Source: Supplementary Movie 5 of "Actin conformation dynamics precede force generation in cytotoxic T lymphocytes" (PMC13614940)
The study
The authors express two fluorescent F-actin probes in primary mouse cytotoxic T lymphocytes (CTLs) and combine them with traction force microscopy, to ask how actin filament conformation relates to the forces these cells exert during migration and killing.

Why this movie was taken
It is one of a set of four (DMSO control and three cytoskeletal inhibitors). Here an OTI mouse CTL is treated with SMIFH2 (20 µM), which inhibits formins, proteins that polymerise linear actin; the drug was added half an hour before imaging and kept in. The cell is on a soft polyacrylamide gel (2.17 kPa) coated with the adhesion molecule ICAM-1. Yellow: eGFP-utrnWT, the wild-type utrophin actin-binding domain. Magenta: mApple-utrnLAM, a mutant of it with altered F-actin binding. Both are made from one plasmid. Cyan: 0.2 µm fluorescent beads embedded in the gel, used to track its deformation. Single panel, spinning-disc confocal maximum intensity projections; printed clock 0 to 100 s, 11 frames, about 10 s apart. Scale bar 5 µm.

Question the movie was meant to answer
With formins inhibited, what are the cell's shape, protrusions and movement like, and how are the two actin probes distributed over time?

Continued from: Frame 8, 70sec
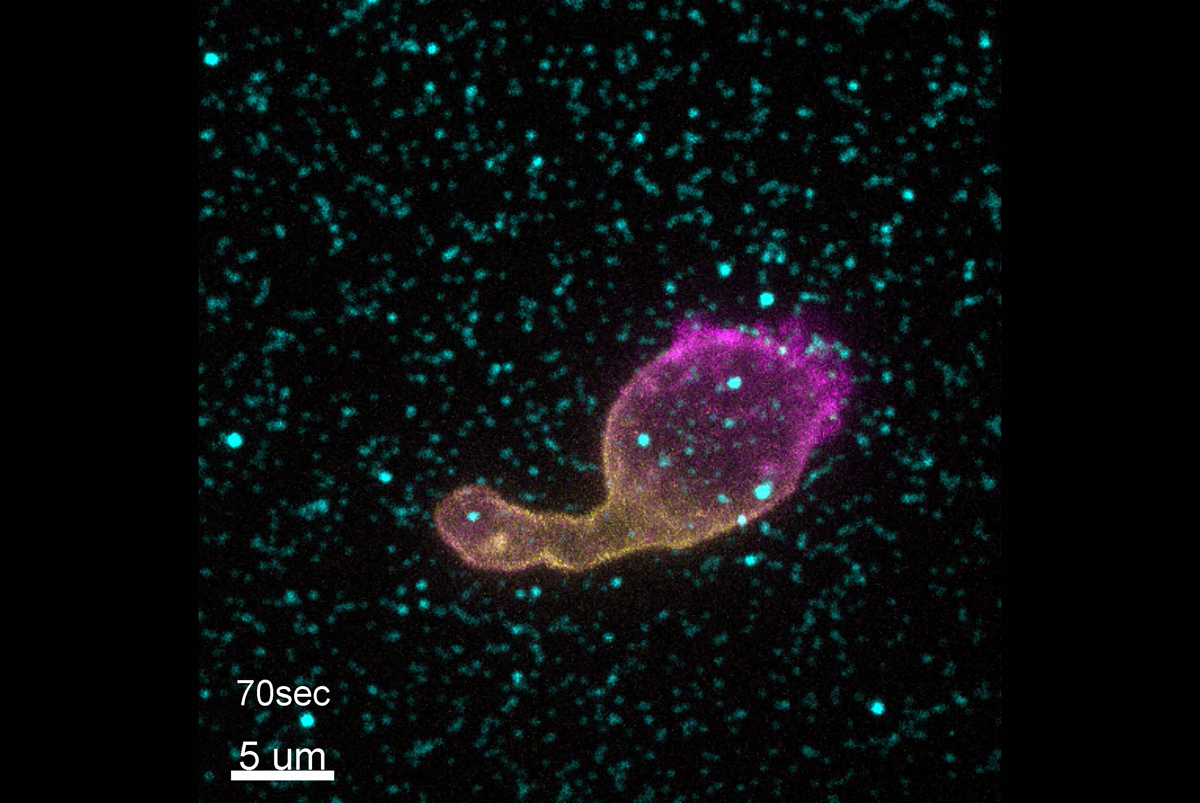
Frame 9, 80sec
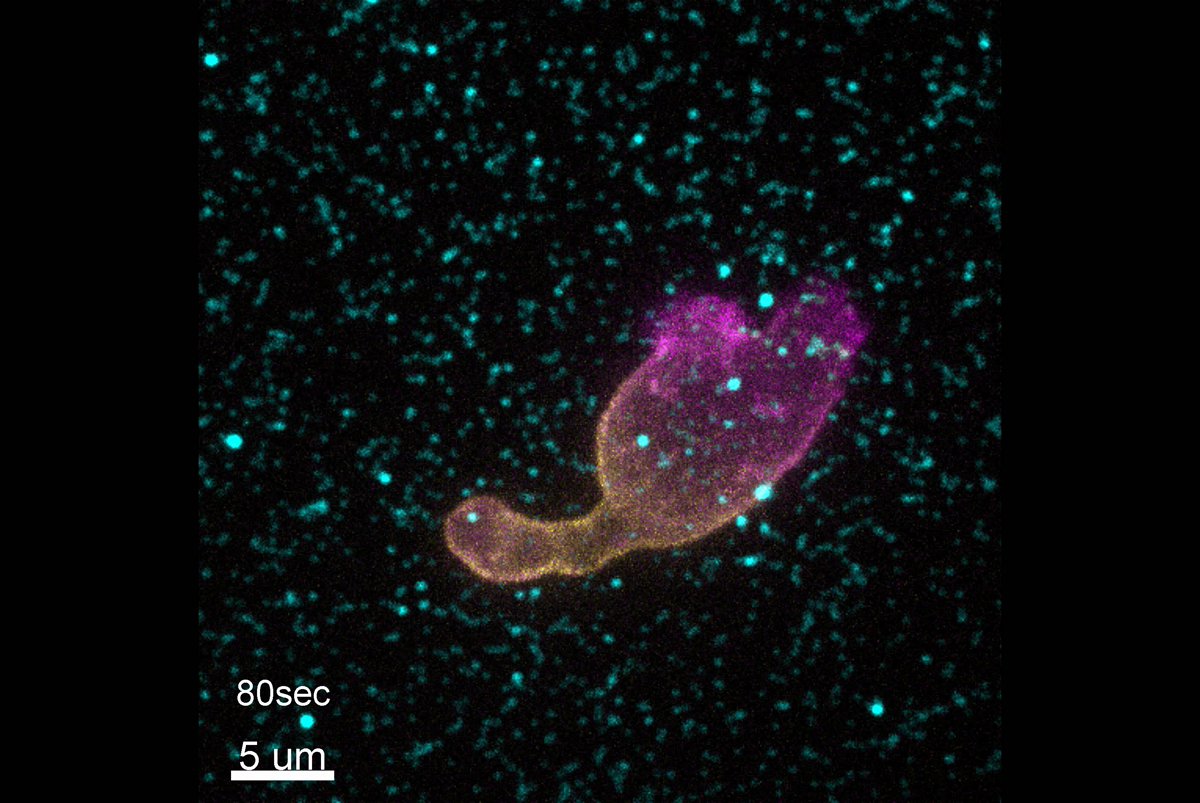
The cell splits its front into two lobes, each utrnLAM-rich with little utrnWT. The far lobe pushes out almost 2 µm. The one nearer the tail advances 1-1.5 µm and also spreads about 2 µm towards the tail, so the two grow at similar rates, while the margin between them stays put as a cleft. The ruffles were therefore two growth sites rather than one sheet, perhaps because local Rac-Arp2/3 activity reinforces itself at each. The tail-side lobe is densely labelled, as expected of branched actin, whereas the far lobe is dimmer and rounder, so it could be a thinner sheet or a partly bleb-driven expansion.

The flank below the far lobe draws in by 0.5-1 µm and exchanges its ragged utrnLAM rim for a thin, smooth edge, again linking probe bias to protrusion. The body elongates along its new axis, and the rear margin's utrnWT band dims further.

The tail tip shifts only about 0.8 µm and loses its bright spot, perhaps as folded cortex opens. Beads show no distinct displacement by eye.

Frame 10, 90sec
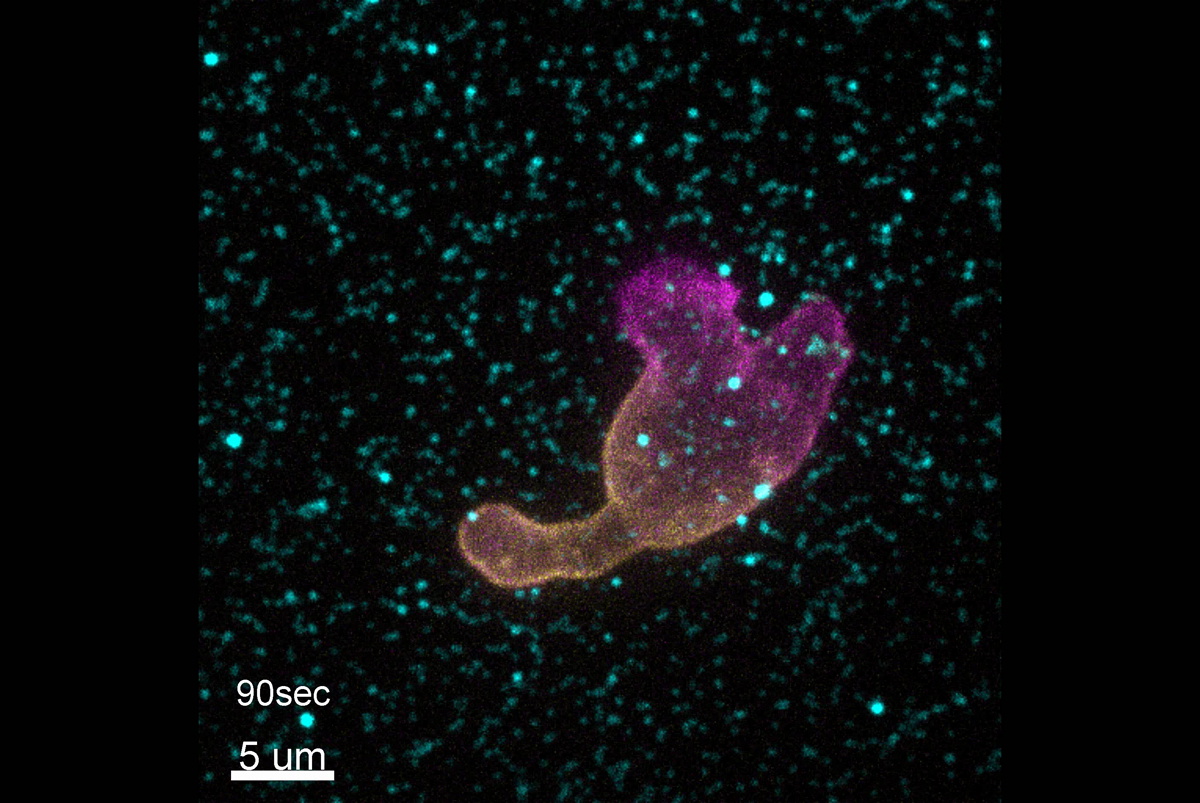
The cell resolves the contest between its two lobes in favour of the one nearer the tail. That lobe pushes out almost 2 µm, spreads about 1.4 µm sideways and becomes a fan roughly 6 µm wide on a narrower base. Its dense utrnLAM rim, with little utrnWT, suits continued Arp2/3-driven growth.

The far lobe reverses, drawing in nearly 1 µm at its tip and outer side. Its rim becomes thinner and smoother, with less utrnLAM excess, as at the first lobe when it began to fail. Its surge was thus a short-lived excursion; actin refilling and retracting a bleb would fit, but so would loss of a lamellipodium to its competitor. Protrusion initiates readily in SMIFH2, but the cell keeps changing which site leads.

utrnWT remains relatively enriched along the rear flanks and tail. The tail tip comes in only about 0.7 µm, so the tail still trails far behind. Beads beside the fan and under the tail show no distinct displacement by eye.

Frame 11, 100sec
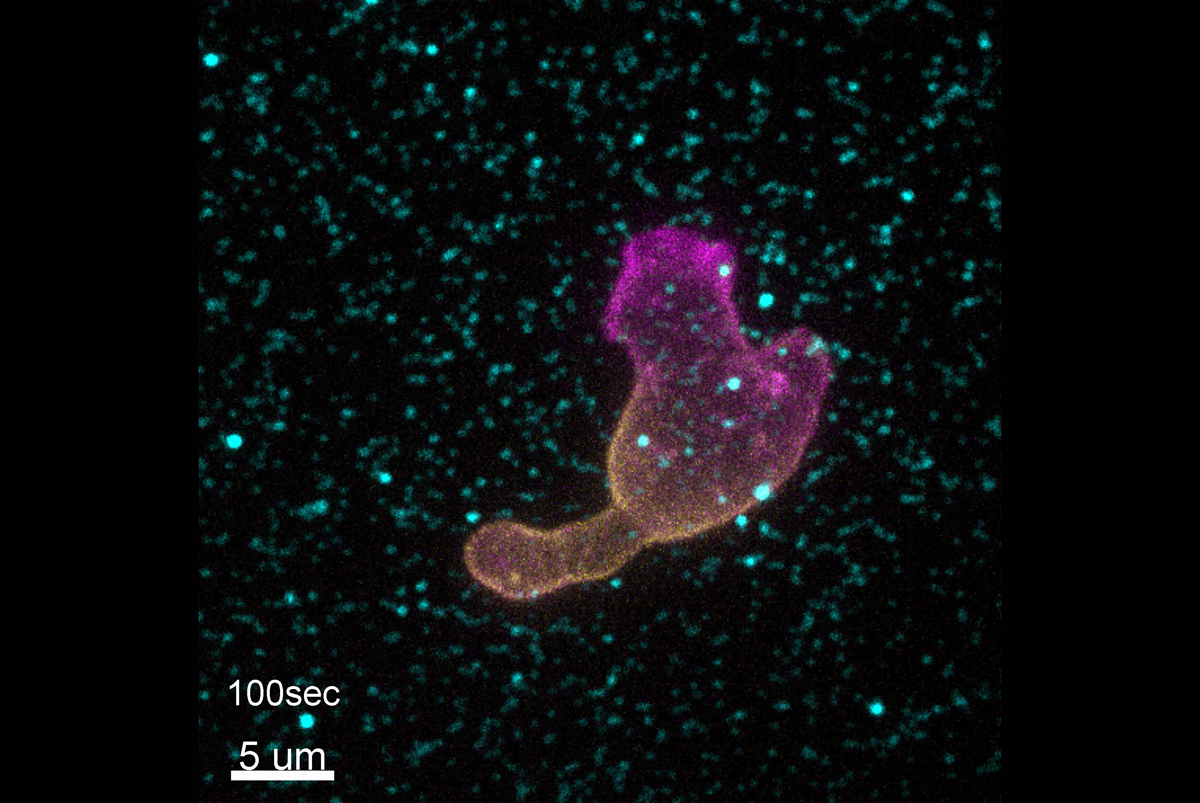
The cell now favours the lobe nearer the tail as its leading front. This lobe advances another 1.4 µm, its corner nearest the tail fills in by up to 2 µm, and its tail-side edge moves out about 0.7 µm, turning the fan into a broad, squared-off sheet. Its rim stays dense in utrnLAM with little utrnWT, as expected if Arp2/3 growth is spreading along the margin.

The losing lobe accelerates its retreat, drawing in about 1.8 µm at its tip and 1 µm on its outer side. Its utrnLAM excess weakens as its utrnWT rises, although utrnLAM still makes up roughly 70% of its signal. A utrnLAM-rich spot about 1 µm wide appears at its base, perhaps a folded ruffle or protrusive actin swept inward.

The tail swings sideways by nearly 1 µm but hardly shortens, and stays relatively utrnWT-enriched. Almost all trackable beads beneath the cell, and those uncovered by the lobe and tail, lie within about 0.04 µm of their starting positions, close to the scatter far from the cell. Any change in traction is therefore very weak, though a constant pull would not show this way. Over 100 s in SMIFH2, polarity, probe sorting and rapid protrusion persist, but the front is unstable and the tail lags; linking these defects to formin loss requires the control.

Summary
This cytotoxic T lymphocyte migrates with dynamic actin protrusions in front and a probably contractile cortex and tail behind. With SMIFH2 present, it stays polarised and reorients almost completely in 100 s. At 0 s it has a utrnLAM-rich lobe, a rounded body and a long, relatively utrnWT-enriched tail. From 10 to 30 s a flank bulge grows into a ragged, utrnLAM-rich front, probably Arp2/3-driven. The old lobe starts losing utrnLAM and gaining utrnWT by 10 s, before it retracts. By 50-60 s it is a small utrnWT-dominated cap; it is absorbed by about 70 s, and the utrnWT excess along the rear margin then fades. The new front splits into two lobes by 80 s, and the tail-side lobe leads by 90-100 s as the other retracts. The tail tip travels about 11 µm, swinging as it follows, but the tail shortens only from about 11 to 9.6 µm and keeps its width. Almost all trackable beads under the cell stay within about 0.04 µm of where they began, barely above background scatter.

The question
The cell is elongated, with broad, ragged, actin-rich protrusions and a persistent tail (0, 30, 80, 100 s). Its movement is mainly reorientation: a flank front replaces the first lobe, splits, then favours one branch (10-100 s), while the cell's centre moves only about 5 µm. utrnLAM dominates active protrusions; utrnWT is relatively enriched in the rear body and tail, and strongest on the collapsing lobe at 50-60 s. Sorting is therefore dynamic and survives the drug.

The paper's DMSO cell, also a single example, keeps one broad front with long utrnLAM-rich spikes and folds, has a short rounded rear, and moves about 14 µm in the same time. The SMIFH2 cell shows ragged sheets without such spikes, an unstable front and a thin tail. Those differences are what formin loss might produce, but the CK666 cell also begins with a tail and the para-nitroblebbistatin cell has a long curled rear, so a tail is not specific to formin inhibition. SMIFH2 also inhibits myosin II, and at 30 µM it cut fibroblast traction about as much as a myosin inhibitor (PMC8121067). One cell per condition cannot settle the cause.

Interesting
1. A front switches probe signature, and begins before it retracts. At the old lobe's rim, utrnWT rises about ninefold from 0 to 60 s while utrnLAM roughly halves; the second losing lobe has only started this by 100 s, at about 70% utrnLAM. Opposite changes rule out simple crowding. Filament conformation is a plausible cause: in neutrophils utrnLAM favours the front more than utrnWT, with similar turnover (PMC7688639), so different exchange rates are a less likely explanation. In vitro, however, myosin fragments shortened the binding of both probes (PMC7688639), so contraction is not a complete answer. The CK666 cell's tail also becomes utrnWT-rich as it shortens, which fits a general link to retraction. The switch is clear; its cause is uncertain. Swap the fluorophores, and image myosin II and cofilin with the ratio.

2. The front nearly reverses while the same tail remains the rear. Rear identity may be more stable than front identity, perhaps held by RhoA, ERM proteins or microtubules, while protrusions compete for Rac-Arp2/3 activity. The behaviour is clear, the mechanism a guess. Image Rac and RhoA biosensors, activate Rac locally, and compare many control cells.

3. The tail sweeps sideways without measurably moving beads, suggesting weak adhesion and slow retrieval rather than anchorage. Under the DMSO cell, tracked beads shift slightly more, up to 0.05-0.07 µm at the 95th percentile, but a constant pull, vertical forces and beads lost beneath the cells would escape this comparison. FMNL1, a formin found at the T cell rear, is needed for efficient migration on ICAM-1 and was proposed to help detach the uropod (PMC11486666), so a lagging tail could reflect its loss or myosin inhibition. Confidence is moderate. Reconstruct traction against a cell-free reference, image the contact by TIRF or interference reflection, label active LFA-1, and compare FMNL1 knockout with selective myosin inhibition.

